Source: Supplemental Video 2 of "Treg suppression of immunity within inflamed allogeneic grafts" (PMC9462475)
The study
The authors transplant allogeneic BALB/c pancreatic islets under the kidney capsule of diabetic mice lacking secondary lymphoid organs (splenectomized B6.LTβR–/–, reconstituted with CD11c-YFP bone marrow), transfer T cells, and use two-photon intravital microscopy to study immune cells within the graft.

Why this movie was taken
It looks at individual effector T cells (Teffs) and islets in living, anaesthetised mice 4 days after cell transfer. Following the approach of Supplemental Video 1, Teffs were transferred without regulatory T cells. Displayed colours: transplanted islets cyan (CellTracker Orange dye), Teffs red (from CFP mice). Track lines are red when a Teff is not contacting an islet and cyan when it is. These are display colours, not the native fluorescence. After a title card there are three segments from the graft. Methods give stacks of 18 optical sections spanning 50 µm, every 30 s for 30 min. A clock in minutes is printed; the scale bar in the last frame is 50 µm.

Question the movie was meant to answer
How do individual Teffs move relative to transplanted islet tissue, and where and for how long do they contact it?

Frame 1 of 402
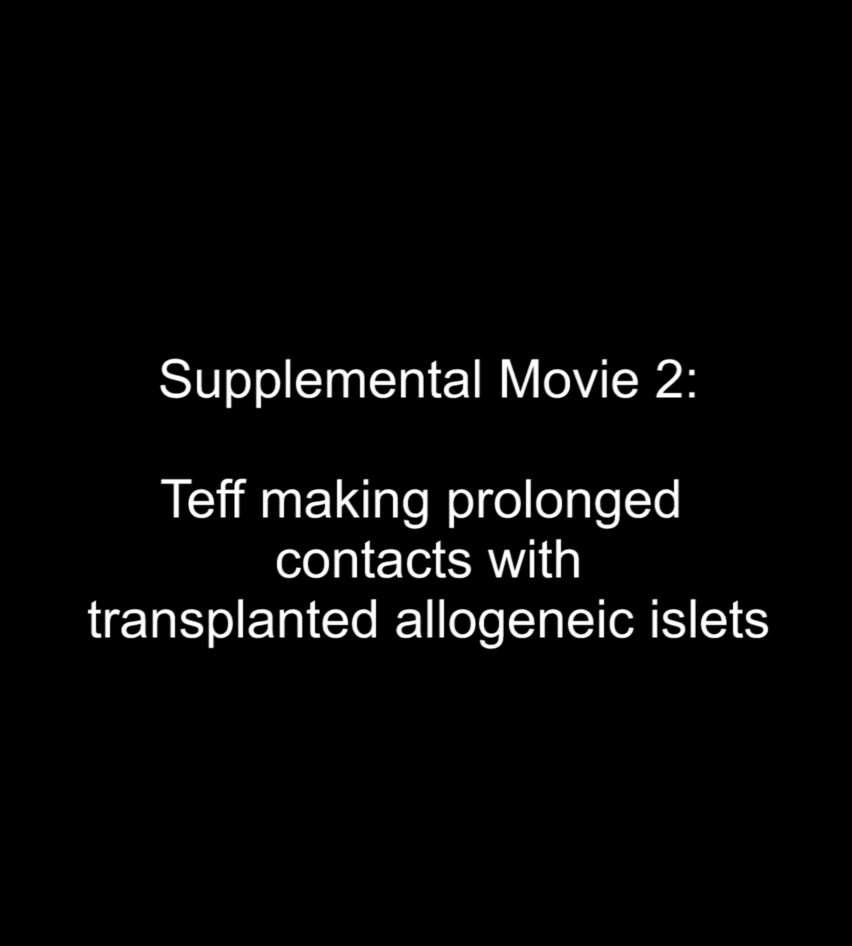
The system is an islet allograft under attack beneath the kidney capsule. BALB/c islets, clusters of mainly insulin-secreting beta cells with other endocrine cells, carry donor MHC that B6-background T cells can read as foreign. The hosts lack lymph nodes and spleen, so the usual sites where dendritic cells prime T cells are missing, and local encounters inside the graft carry more weight. Host CD11c-YFP cells could present donor antigen there, but they are not among the labels described for this movie.

In other tissues, effector T cells crawl by actin-driven amoeboid migration, and strong T-cell receptor engagement raises calcium and makes them slow or stop. Stable contact can support cytotoxic killing or cytokine release, while brief contact suggests scanning. The movie tests which behaviour CFP-expressing Teffs show around CellTracker Orange-labelled islets, four days after transfer and without transferred regulatory T cells to restrain them. Contact alone will not prove antigen recognition or killing, since adhesion or physical confinement could also hold a T cell in place.

No tissue is visible yet: this is a title card, and its "prolonged contacts" is the authors' conclusion. The positions, motility and contact state of the Teffs remain to be seen.

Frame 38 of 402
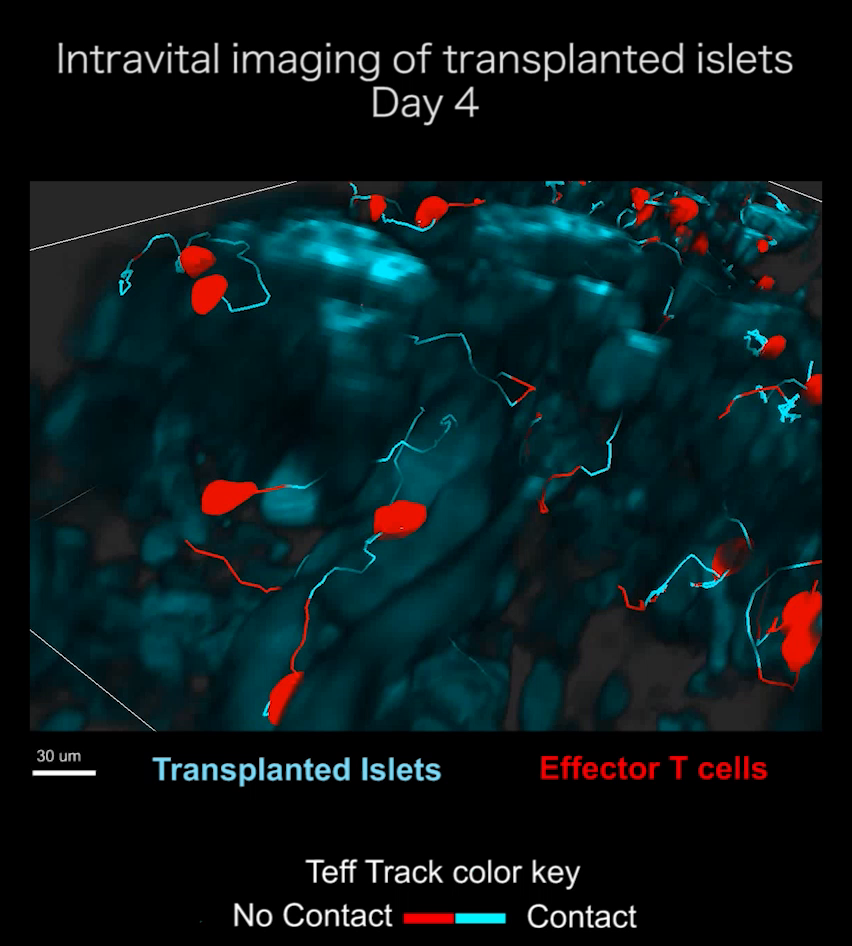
The Teffs have already reached the graft by day 4 and are spread along the islet margins and over the islet tissue, so they can meet donor cells directly. Their tracks suggest two behaviours. Some are tight coils marked almost entirely as contact, as expected if a T cell stays beside one patch of islet, perhaps held by T-cell receptor and integrin adhesion. Others run for tens of micrometres and switch between contact and no contact, which fits Teffs crawling along islet surfaces and crossing the gaps between them. Contact therefore does not always mean arrest: several long, bending paths remain in contact throughout.

Some Teffs are rounded, while others are elongated or tapered, probably polarized for crawling. Their apparent size depends on perspective and surface rendering, so it is not evidence of blast enlargement. With only one tissue view so far and no visible clock, direction, speed and contact duration cannot yet be read, and no islet-cell killing is shown.

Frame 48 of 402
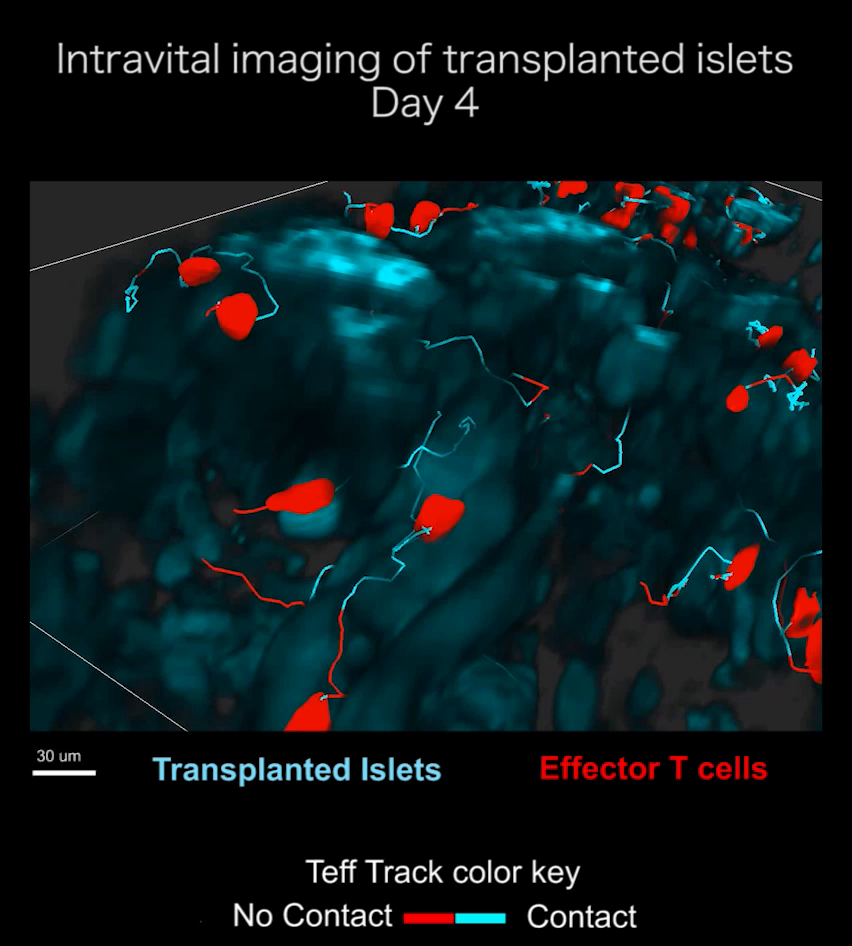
The Teffs now split into movers and stayers, consistent with active crawling alongside local retention. The tapered Teff leaves a no-contact stretch and advances about a cell length onto a small piece of islet, entering the contact part of its track. Its body stays elongated and a narrower end now trails, as expected of a polarized cell with actin pushing at the front and myosin contracting the rear. Near the upper islet margin, one Teff changes shape, leaves a short no-contact stub and pulls away from its neighbour onto a looping contact path, while the neighbour barely moves. The central Teff also reshapes but remains near its kinked contact track, so membrane activity continues without much travel, perhaps because adhesion or antigen receptor signalling holds it.

Tracks extend ahead of these cells, so they show full paths, not just past movement. The turning view accounts for the shared drift of islets and tracks. A clock flashes once, at 2 min, near the start of this stretch; one reading dates the behaviour but gives no speed or contact duration.

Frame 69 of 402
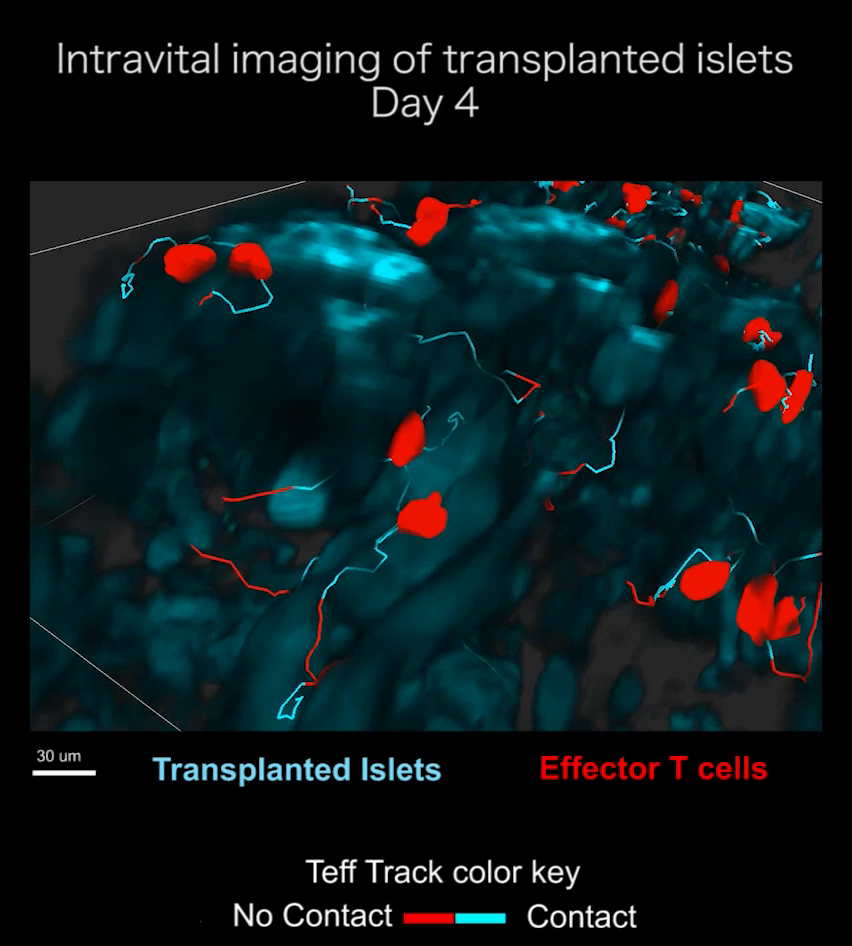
The Teffs keep patrolling the islet surface, with travel along contact paths continuing beside local holding. Along the upper islet margin, the Teff that had pulled away from its neighbour follows its curved contact track and ends up beside that neighbour again, so it covers several cell lengths without losing the islet. Adhesion permissive enough for crawling could explain this. The neighbour barely shifts. The central Teff slides about a cell length along its kinked contact path, then returns and reshapes, which suggests confined probing rather than a frozen, synapse-like arrest.

Contact also ends and begins. The lowest Teff leaves a small contact loop, enters a no-contact stretch and disappears, while a Teff to the right moves from a no-contact path to a coiled contact site beside another Teff.

The tapered Teff fades as it advances past the small islet piece, probably going deeper or out of the imaged volume rather than dying. Another then emerges nearby on the islet; whether it is the same cell is unclear.

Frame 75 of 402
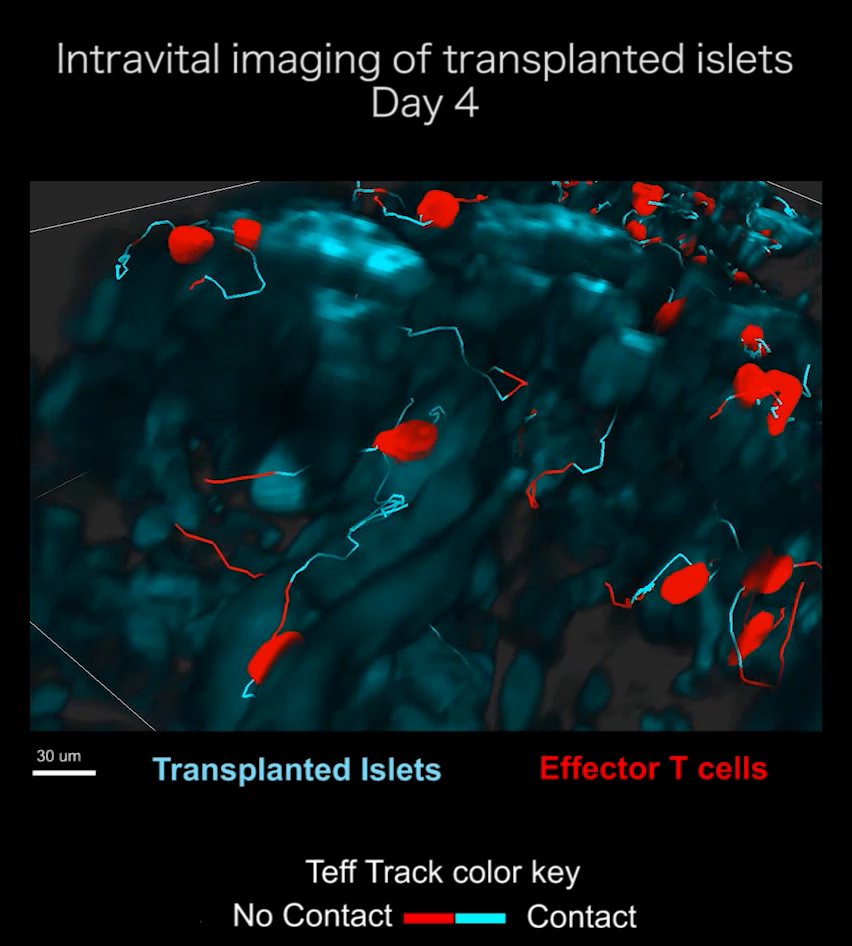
The Teffs keep exchanging sites on the islet while retention at any one patch stays local. A brief clock now puts this stretch at about 9 to 10 minutes, so these changes unfold over roughly a minute.

The central Teff vanishes abruptly, exposing a tight knot of contact track beneath it. That supports confined probing of one patch, though its contact was not permanent arrest. It may have left the imaged volume or its rendered surface may have been lost; no fragments point to death. Just above, the recently emerged Teff pushes out a side lobe, then lengthens along that new direction, as expected when actin-driven protrusion resets a T cell's polarity.

Near the lower contact loop, an elongated Teff emerges along the no-contact stretch, perhaps the one that disappeared earlier. It begins to appear before the central Teff vanishes, so they are probably separate cells. Farther right, two crowded Teffs separate and lengthen, while the neighbouring oval Teff holds its place.

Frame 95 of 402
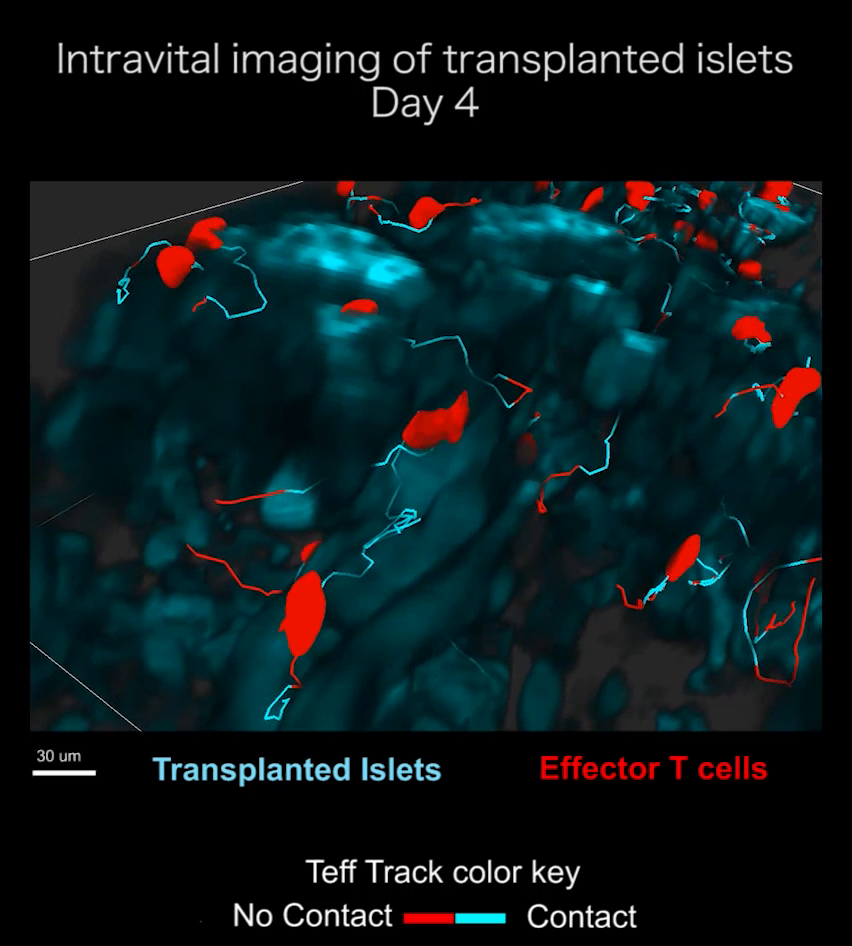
The lower Teff crosses a gap between islet contacts by amoeboid crawling, over about 5 minutes (roughly 10 to 15 min). From beside its contact loop it sends a narrow lobe along the no-contact stretch. The cell body then flows into the lobe and rounds up, and the cell lengthens again about a cell length farther on, where its path returns to contact. Actin probably drives the lobe while myosin contraction brings up the rear. Leaving one contact evidently does not end its engagement with the islet.

Contact crawling is widespread. The oval Teff on the lower right, which had stayed at its contact knot, now lengthens and leaves it along a contact path, so even a held cell can set off without losing the islet. At the upper margin the mobile Teff keeps following its contact path and starts to pass behind its neighbour, which stays on its own small coil. The Teff higher on the islet instead rounds, throws out a necked lobe and broadens along it, yet hardly travels, consistent with probing under local retention.

Of the two Teffs in the lower right loop, one passes out of view at the edge and the other fades, while another surfaces on the upper islet, probably through movement in depth. The crowded pair on the right renders as one body, which could be merged surfaces.

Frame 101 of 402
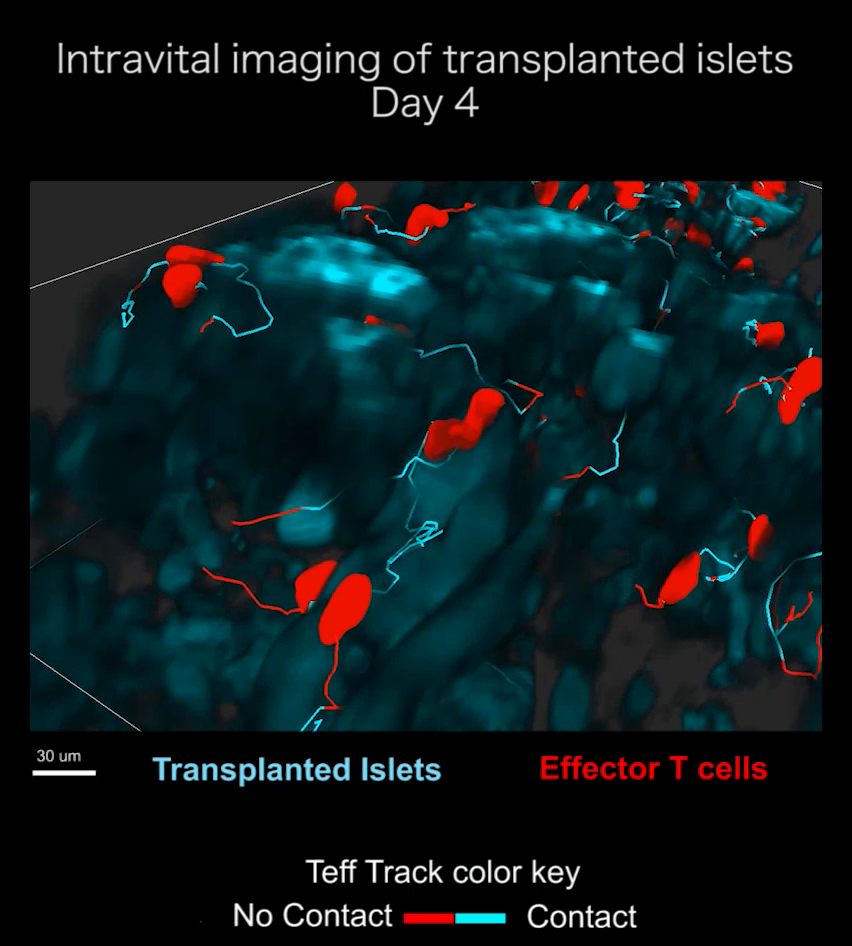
The lower Teff completes its crossing and re-engages the islet by about 17 min. It moves about half a cell length onto the contact part of its path, lengthening the no-contact trail behind it, and stays streamlined, as expected of sustained front-rear polarity. Beside it a second Teff swells into view at the contact end of another path, where that path meets a no-contact stretch. It appears in place rather than travelling in along that stretch, so it probably rises from depth and its route to the islet edge is unknown.

On the lower right, the oval Teff keeps crawling along its contact path, lengthened and now well away from its knot, with no break in contact. At the upper margin the mobile Teff stretches out behind its stationary neighbour. Higher on the islet, the lobed Teff extends its leading lobe further while its rear stays put, becoming a long, necked body. The earlier probing may now be turning into departure, with an adhesive rear delaying it, though travel is not yet shown.

A small Teff beside the upper right contact coil briefly looks fragmented, then becomes compact, which argues against death. Another Teff appears suddenly near the lower right contact site, while the one on the upper islet fades to a sliver, both probably from movement in depth.

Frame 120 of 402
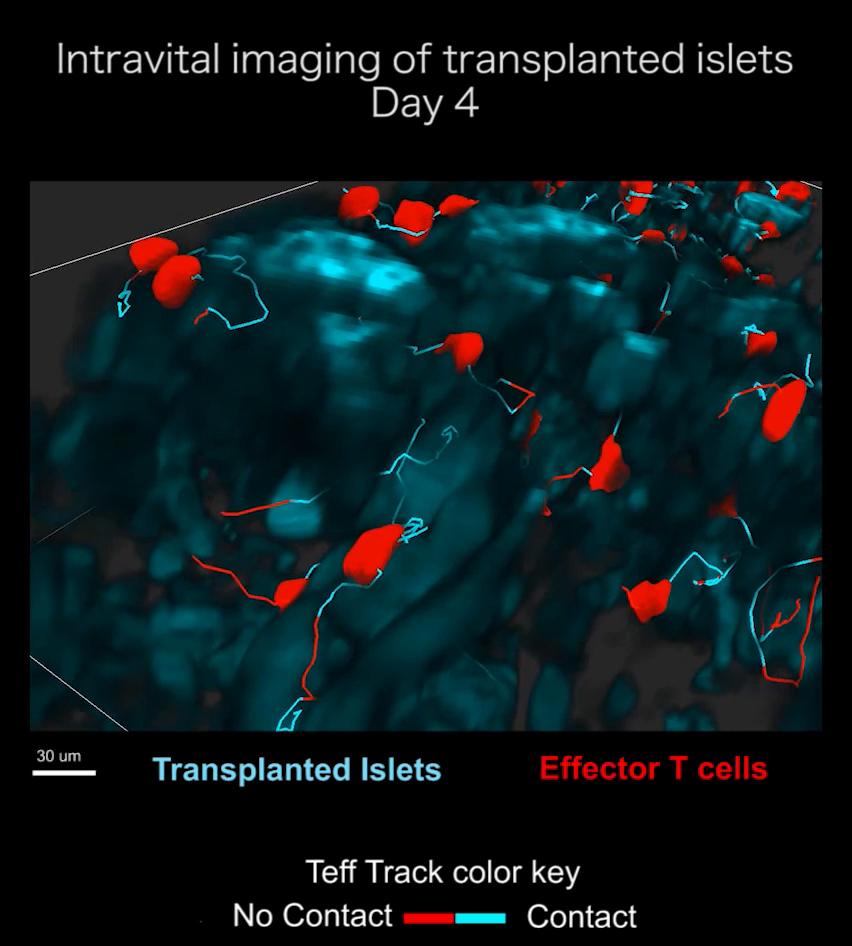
The Teff that crossed the gap now crawls farther over the islet, turning re-engagement into sustained contact. Between about 17 and 22 min it moves some 30 µm toward the tight contact knot while its body goes from elongated to many-lobed, then compact and elongated again. That fits competing actin protrusions resolving into one front. The second Teff at the islet edge narrows and shifts to the border of its no-contact stretch, so being at the same site did not produce the same behaviour.

Departure of the long, necked Teff along its lobe, suggested earlier, is not supported: it shrinks and disappears, probably moving in depth. The sliver on the upper islet also vanishes, then a Teff surfaces farther along the same contact path, possibly the same cell, and creeps forward.

At the upper margin the mobile Teff passes behind its stationary neighbour and comes out on the other side, near the end of a contact path it has followed for nearly 20 min. Prolonged contact can therefore go with continuous crawling past a cell that stays put. To the right, an emerging Teff lengthens and slides down a contact path. Lower down, the oval Teff reaches the border between its contact path and a no-contact stretch and broadens there. Retention, travel in contact and release thus coexist in one graft.

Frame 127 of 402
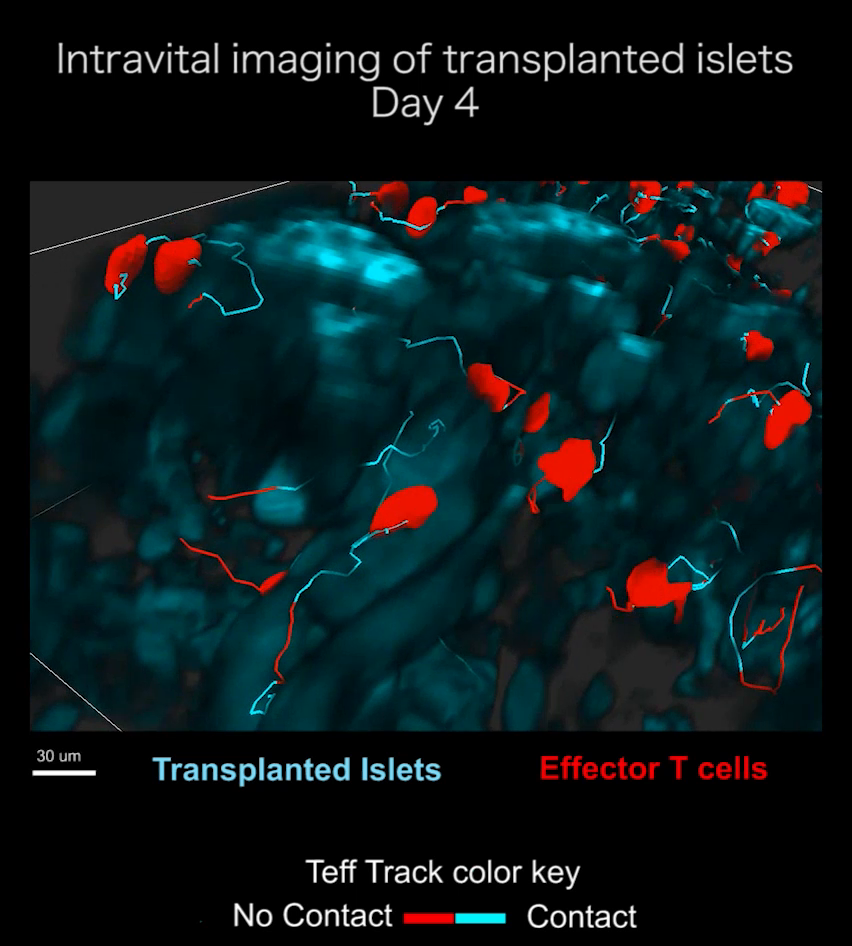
The Teffs now hesitate at the borders between contact and release. The cell that crossed the gap reaches the tight contact knot and covers it. Its front swells into a broad body with a narrowing rear, then evens out to an oval, as expected if actin pushes the front while myosin draws up the rear. Whether the knot will hold it is not yet clear.

On the upper islet, another Teff creeps along its contact path to the edge of a no-contact hairpin. To the right, the Teff sliding down its path becomes broad and many-lobed near a no-contact stretch, suggesting competing protrusions before its next move. Lower down, the Teff at the far end of its contact path pushes a long lobe back toward the knot it had left, while its body shifts by less than a cell length, so this is a reach rather than a return.

At the upper margin the mobile Teff, having passed its neighbour, crosses a short no-contact stretch and lengthens onto a small contact coil of its own, while the neighbour stays. The crawling cell thus moves toward a local hold at a new site. Adhesion or antigen signalling could favour this, but tissue confinement could also guide it.

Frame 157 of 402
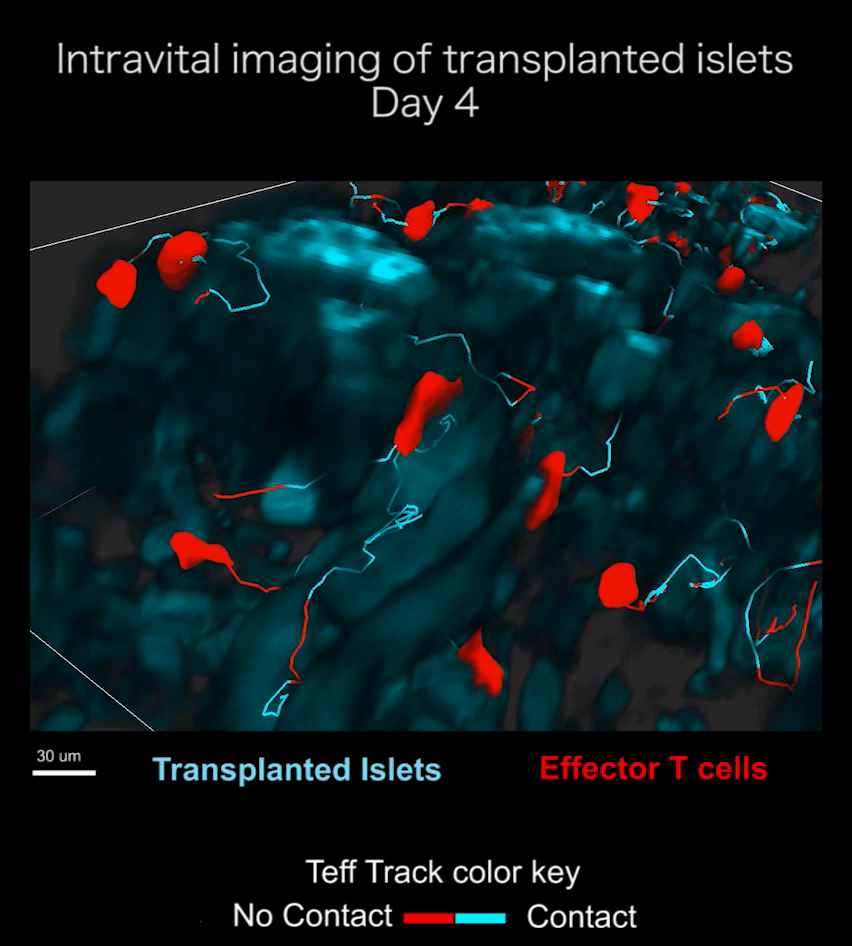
The tight contact knot does not hold the Teff that crossed the gap: the cell pauses there for about 5 minutes, then crawls on without losing the islet. It reshapes over the knot, pushes a lobe up the islet, lengthens behind it and travels about 40 µm along a contact path in the last 4 minutes. Its front ends broad and forked, perhaps as actin protrusions compete over the next direction. Contact here is serial, with a local pause inside an engagement that has lasted about 13 minutes and is still open, so adhesion or receptor signalling may slow the cell without arresting it for good.

Other Teffs disengage. The second Teff at the islet edge crawls away along its no-contact path. The many-lobed Teff on the right also enters a no-contact stretch, extends a side lobe, withdraws it and lengthens. Lower right, the Teff that had reached back toward its knot withdraws that lobe, waits at the end of its contact path and then rounds up on the no-contact stretch. The hairpin Teff shrinks from view while another emerges below, probably through movement in depth. At the upper margin, the Teff that passed its neighbour now stays on its new coil, and the neighbour has not left its own.

